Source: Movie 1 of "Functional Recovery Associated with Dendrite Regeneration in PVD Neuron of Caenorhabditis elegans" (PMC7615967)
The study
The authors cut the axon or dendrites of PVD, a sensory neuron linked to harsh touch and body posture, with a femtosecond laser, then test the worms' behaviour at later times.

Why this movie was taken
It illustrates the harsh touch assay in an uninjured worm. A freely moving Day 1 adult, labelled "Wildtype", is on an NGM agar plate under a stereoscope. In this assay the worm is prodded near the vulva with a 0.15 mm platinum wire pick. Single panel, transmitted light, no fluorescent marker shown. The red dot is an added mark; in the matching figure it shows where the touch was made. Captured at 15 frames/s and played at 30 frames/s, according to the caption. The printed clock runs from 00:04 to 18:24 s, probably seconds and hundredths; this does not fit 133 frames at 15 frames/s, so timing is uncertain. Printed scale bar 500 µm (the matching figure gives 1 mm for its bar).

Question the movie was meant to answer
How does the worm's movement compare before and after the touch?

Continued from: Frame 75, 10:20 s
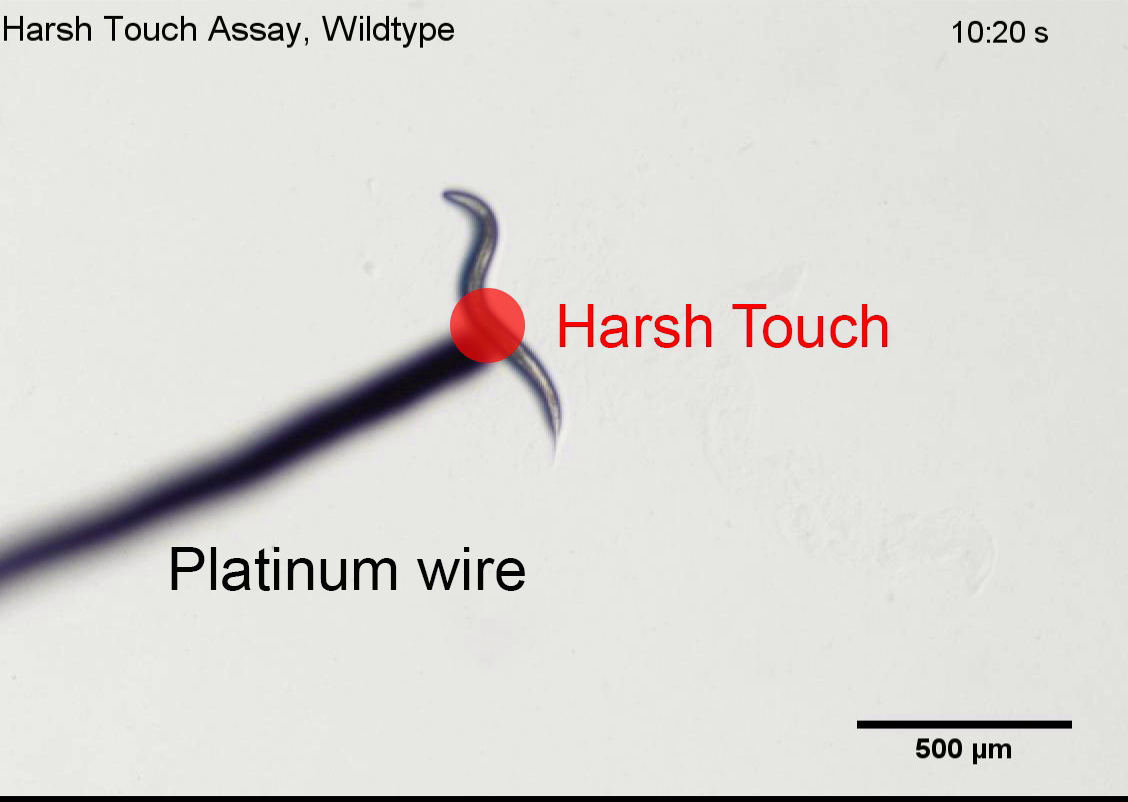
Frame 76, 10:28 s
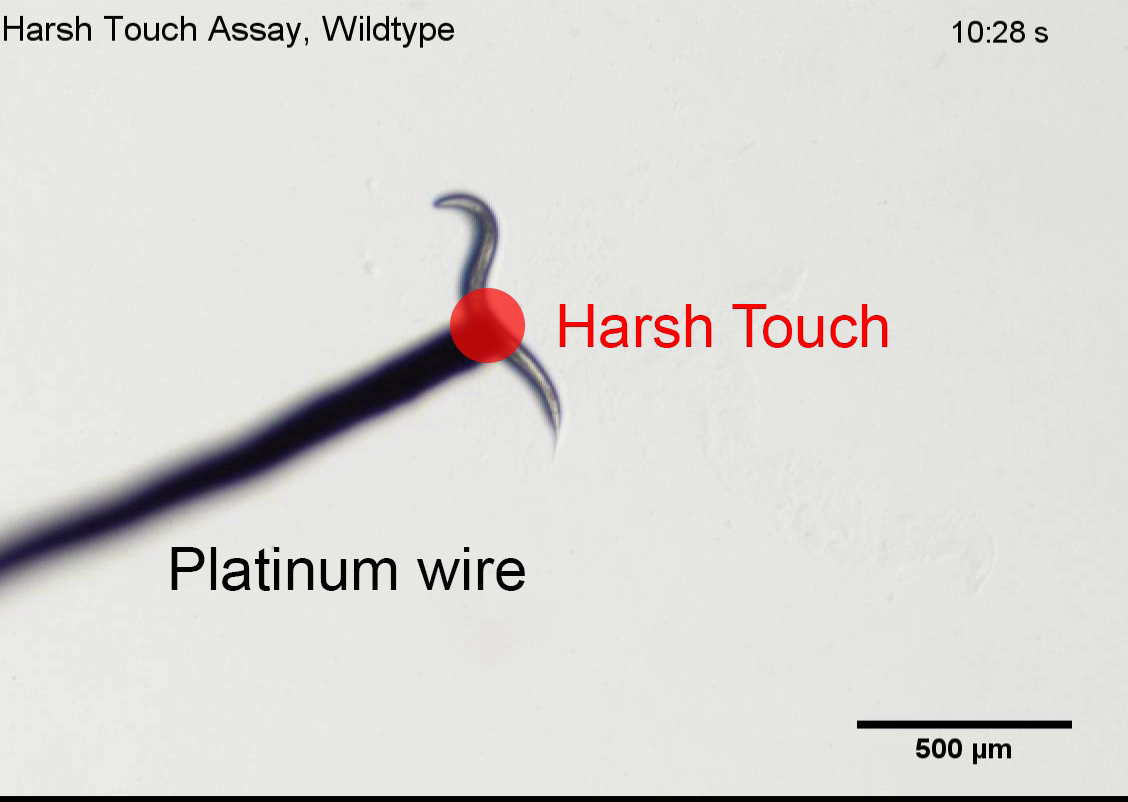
The worm keeps crawling slowly forward under the wire, and its midbody shows no sign of escape. The platinum wire sharpens near its tip, so it has probably come lower and may now be pressing harder on the skin over PVD's dendrites. It still covers the near flank, while the far flank is not displaced.

The tail end and the head each gain only a few hundredths of a body length or less, so movement is easy to miss in one step, but the body in front of the contact lengthens slightly while the rear follows, which is forward progress. The head tip dips back a little toward the wire's side, a small swing on top of the larger bend, which stays just behind the head. This weak movement does not mark a response. The sensory signal may already be reaching the command interneurons with too little time for muscle to show it, but the continuing creep argues that the wire is not pinning the midbody to the agar.

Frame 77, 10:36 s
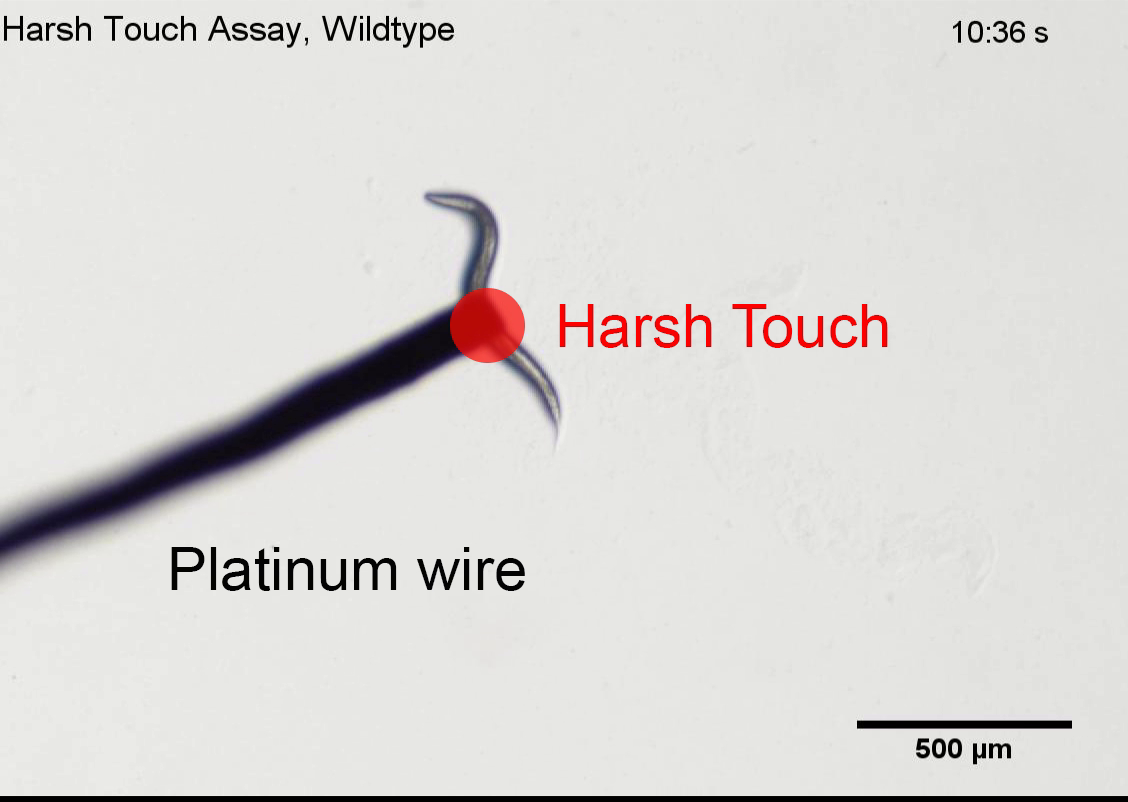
The worm still has not begun an escape; its forward wave continues under the prod. The head straightens as its bend passes back into the neck, where the sharpest curvature now lies nearly one-fifth of a body length behind the head tip. The opening of the hook since 10:12 is therefore better read as the start of an ordinary forward wave moving off the head than as a reaction to the wire. The tail end also creeps forward another hundredth of a body length or so, in keeping with the slow baseline.

The head tip has dipped and risen slightly over these tenths of a second, which may be foraging-like movement driven by head motor neurons such as RMD, but this is small beside the steady outward reach.

The wire is sharper near its tip, so it is probably still being lowered onto the midbody. PVD may already be depolarised, but AVB and B-type output probably still dominates, since no bend has turned back toward the head.

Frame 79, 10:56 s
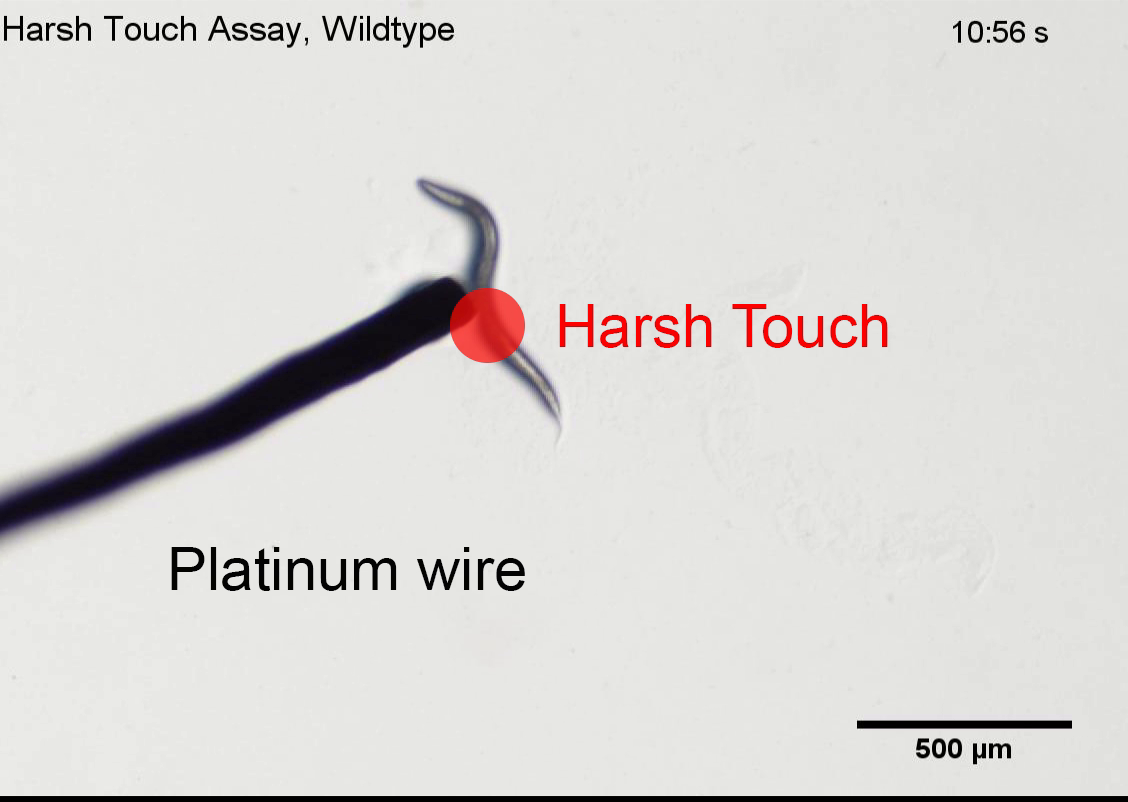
The worm is still running its forward wave as the prod comes fully down. The bend that left the head lies farther back in the neck at 10:56, the head reaches forward, away from the tail, and the rear trunk loses much of its curve as the older bend runs off toward the tail. Since the wire first came near at 10:04 the tail end has gained nearly one-tenth of a body length in just under a second, the same slow pace as before touch, so the straighter rear needs no escape command to explain it.

The platinum wire is now sharp and sits against the flank a little ahead of midbody, roughly two-fifths of the way from head to tail, with the agar disturbed around its tip. It has therefore reached the surface and probably slid off or along the skin, stretching tissue over PVD's dendrites. Firm contact may thus have come nearer 10:56 than the mark's appearance at 10:20, making the absence of a response until now weak evidence of a delayed one.

A spot this far forward may also lie within reach of the anterior touch neurons ALM and AVM, which in other work favour reversal. A small push from the wire may add to the head's reach.

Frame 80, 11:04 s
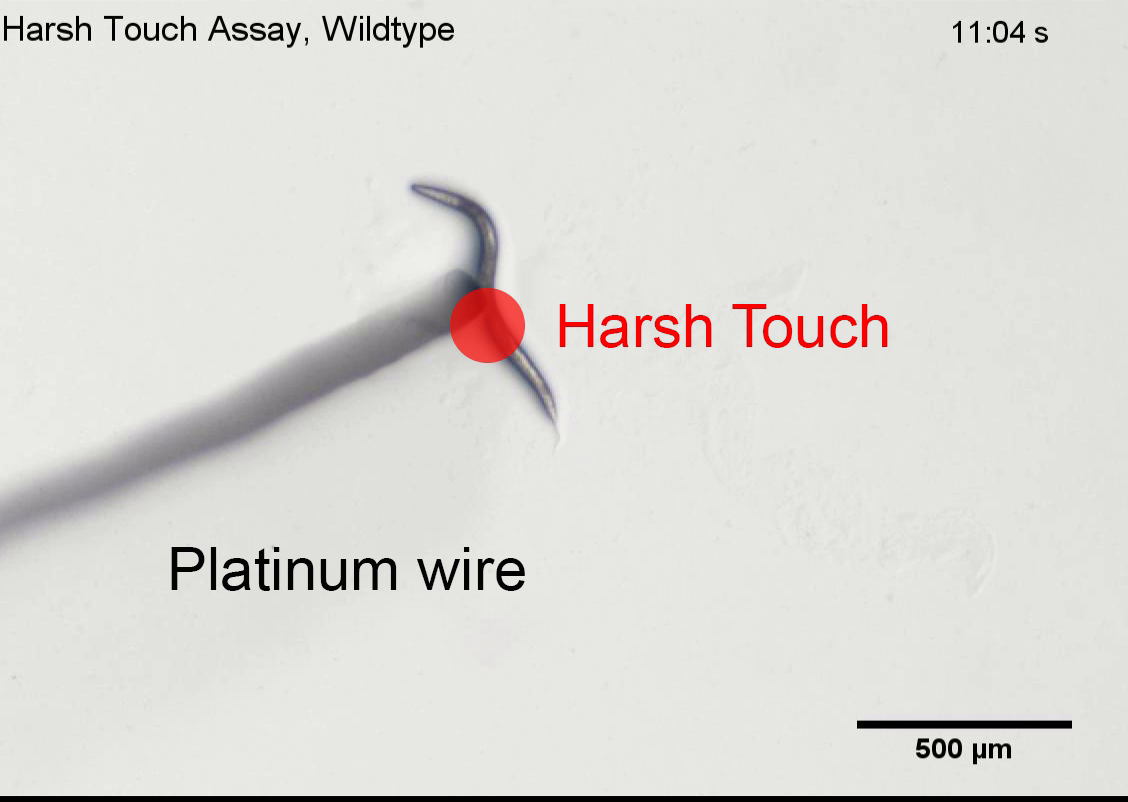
The worm is probably being released from the prod, but it shows no escape yet. The platinum wire turns pale while keeping almost the same outline, which suggests a frame blended across its rapid lifting rather than a slow withdrawal, so the moment contact ended is uncertain.

The straightened rear trunk largely persists, and the head tip reaches a little farther toward the wire's side. The neck bend shifts tailward by only about one-fortieth of a body length, to nearly a quarter of the way down the body. This is the direction and pace of the forward wave seen since 10:12, so the forward program is probably still in force, with neither an acceleration nor a retreat. Elastic recoil of the body and agar as the wire lifts could add a little to the shift.

PVD's signal may already have reached the command interneurons. With the midbody probably freed, the direction of the next travelling bend should be a better readout than this posture.

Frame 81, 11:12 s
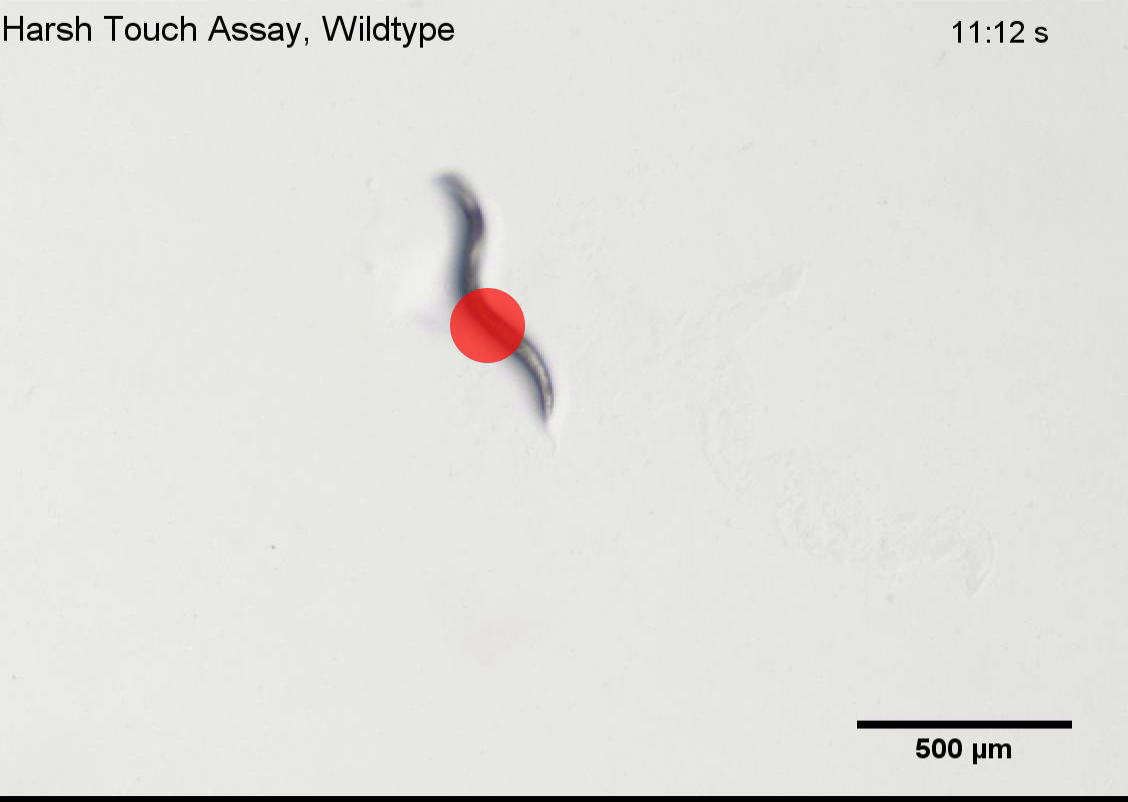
The worm is now free of the wire and is probably starting a reversal, the first clear change of command since the prod. The neck bend, which had been moving tailward until 11:04, has become shallower and jumped back toward the head, an opposite bend lies behind it in the midbody, and the previously straight rear trunk now curves in front of the tail. Bends shifting headward, with a fresh one at the rear, match this worm's earlier backing, so AVA and A-type motor neurons may be taking over from the forward circuit, perhaps driven by PVD. If firm contact came near 10:56, the switch took only about a quarter of a clock second.

Real backward travel is not yet shown: the tail tip has hardly moved, and the head tip has swung sideways by about a tenth of a body length without drawing back. The change is also large for one short step: the lifting wire could have tugged the body, and the blurred outline fits either fast motion or a body briefly lifted out of focus. A small scar left in the agar beside the body shows that the wire did press the surface there. Sustained headward waves would separate a muscle response from a mechanical effect, and their speed could be compared with the spontaneous reversal.

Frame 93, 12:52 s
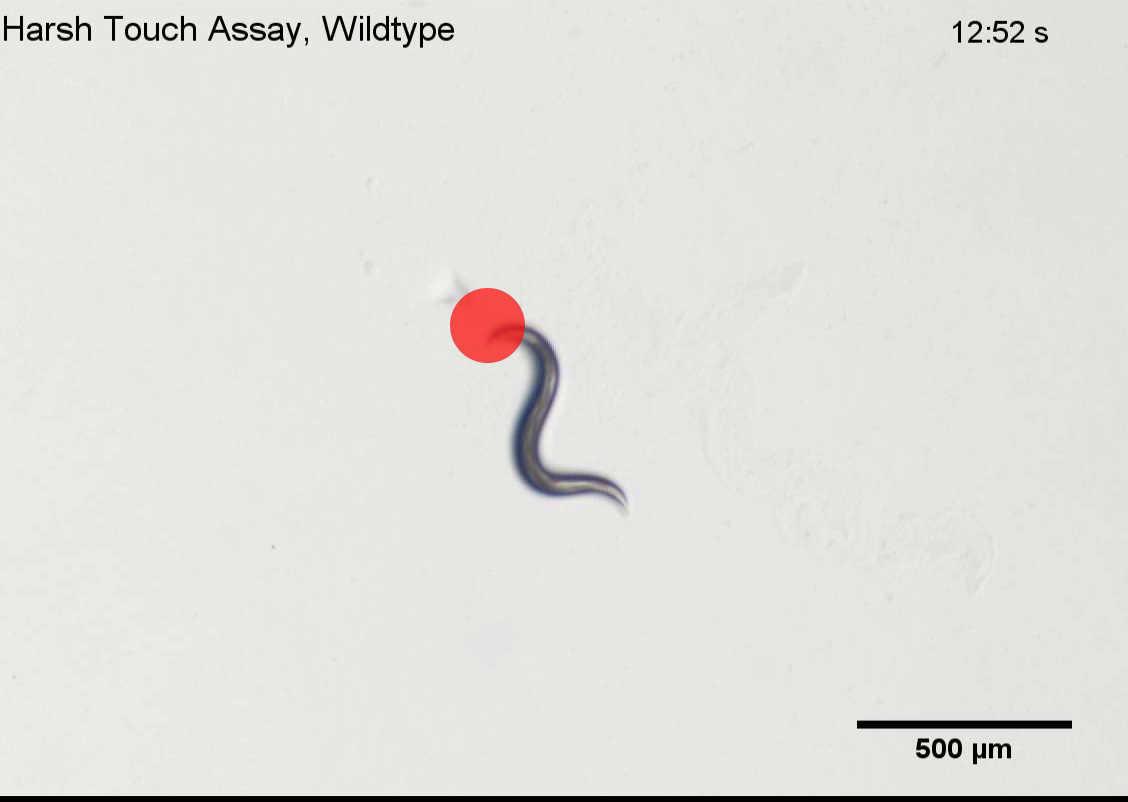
The worm is now in sustained reversal away from the prod, which confirms that the response suspected at 11:12 is driven by muscle and was not just a tug from the wire. Successive bends start at the tail and pass through the midbody to the head, so A-type motor neurons are probably dominant under AVA, AVD and AVE. The tail is displaced by about a third of a body length and the head by about half, leaving the head near the touch site.

The clock rolls over at 60, so its second field counts sixtieths, not hundredths, and its steps fit two or three frames of a 15-per-second recording. The first cycle takes about 0.8 clock seconds and the next about 0.9, against about 1.5 in the spontaneous reversal, although an unusually large change of posture at 12:08 may hide missing frames. Bends travel along the body nearly twice as fast as in the spontaneous reversal, and the body slides back a little over twice as fast. Slip has changed little, so the extra speed comes mainly from quicker waves.

This vigour and timing favour a touch response, though spontaneous backing remains possible. In other work, stimulating PVD with light sped forward movement without changing the chance of reversal (PMC6435754), so ALM, AVM or anterior harsh-touch neurons may contribute, especially as the wire tip last lay a little ahead of midbody.

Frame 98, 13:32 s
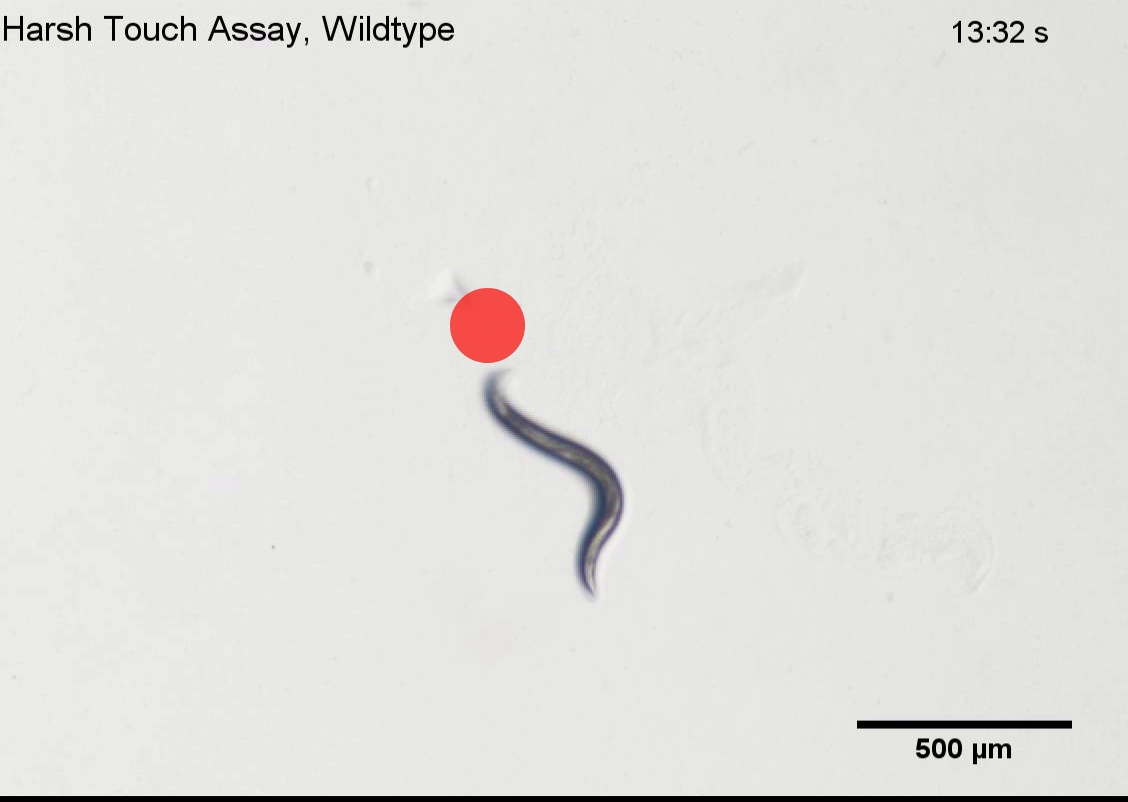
The worm is still backing away from the prod, and its head has now cleared the touch site. The midbody bend runs forward into the neck and almost off the head, the head hooks and then uncurls, and the tail bend moves into the rear trunk as an opposite one begins at the tail tip. This headward order argues for continued A-type drive under AVA. With the wire gone, the reversal is outlasting the stimulus, probably through sustained command activity.

The beat has slowed: this half-cycle took about 0.67 clock seconds, so a full cycle would need about 1.3, close to the spontaneous rhythm. Yet each bend still runs along the body nearly as fast as just after the prod, about 1.8 times faster than in the spontaneous reversal, because the bends have become longer. The body shifts about one-sixth of its length, sliding back about half as far as each bend travels along it, a slightly better grip than in the spontaneous reversal. Fast-travelling bends, more than reduced slip, therefore keep this retreat quick. No omega turn has begun.

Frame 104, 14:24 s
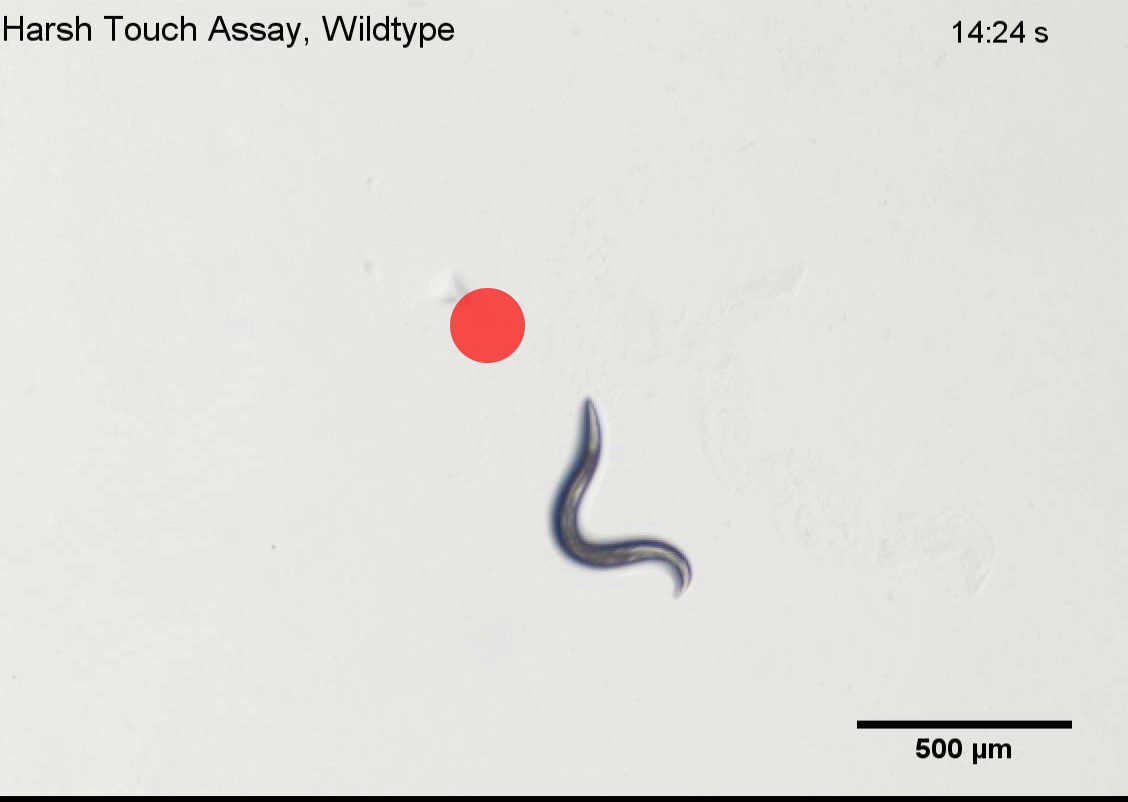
The worm is still reversing about 3.2 clock seconds after backing first appeared at 11:12, already longer than its spontaneous reversal of roughly 2. Bends keep passing headward: the midbody bend moves through the neck and hooks the head before running off it, the rear bend takes its place in midbody, and a new opposite bend forms at the tail. A-type motor neurons therefore probably remain driven by AVA, and the longer bout supports a touch-evoked response better than rhythm did, although spontaneous reversals vary in length.

The retreat falters, then picks up again. The body slides back least around 13:40 to 13:48, while the front of the body is nearly straight, and then faster with each step up to 14:24 as deep bends re-form. Half a cycle again takes about 0.7 clock seconds, so backward drive is not clearly weakening. Until 14:16 the rear bend stays almost fixed on the agar while the tail slides out through it, which indicates good grip; then the head straightens abruptly. The body shifts by just under one-fifth of its length. The midbody bend is now deep, but the overall head-to-tail axis hardly turns, so neither an omega turn nor a return to forward crawling is evident.

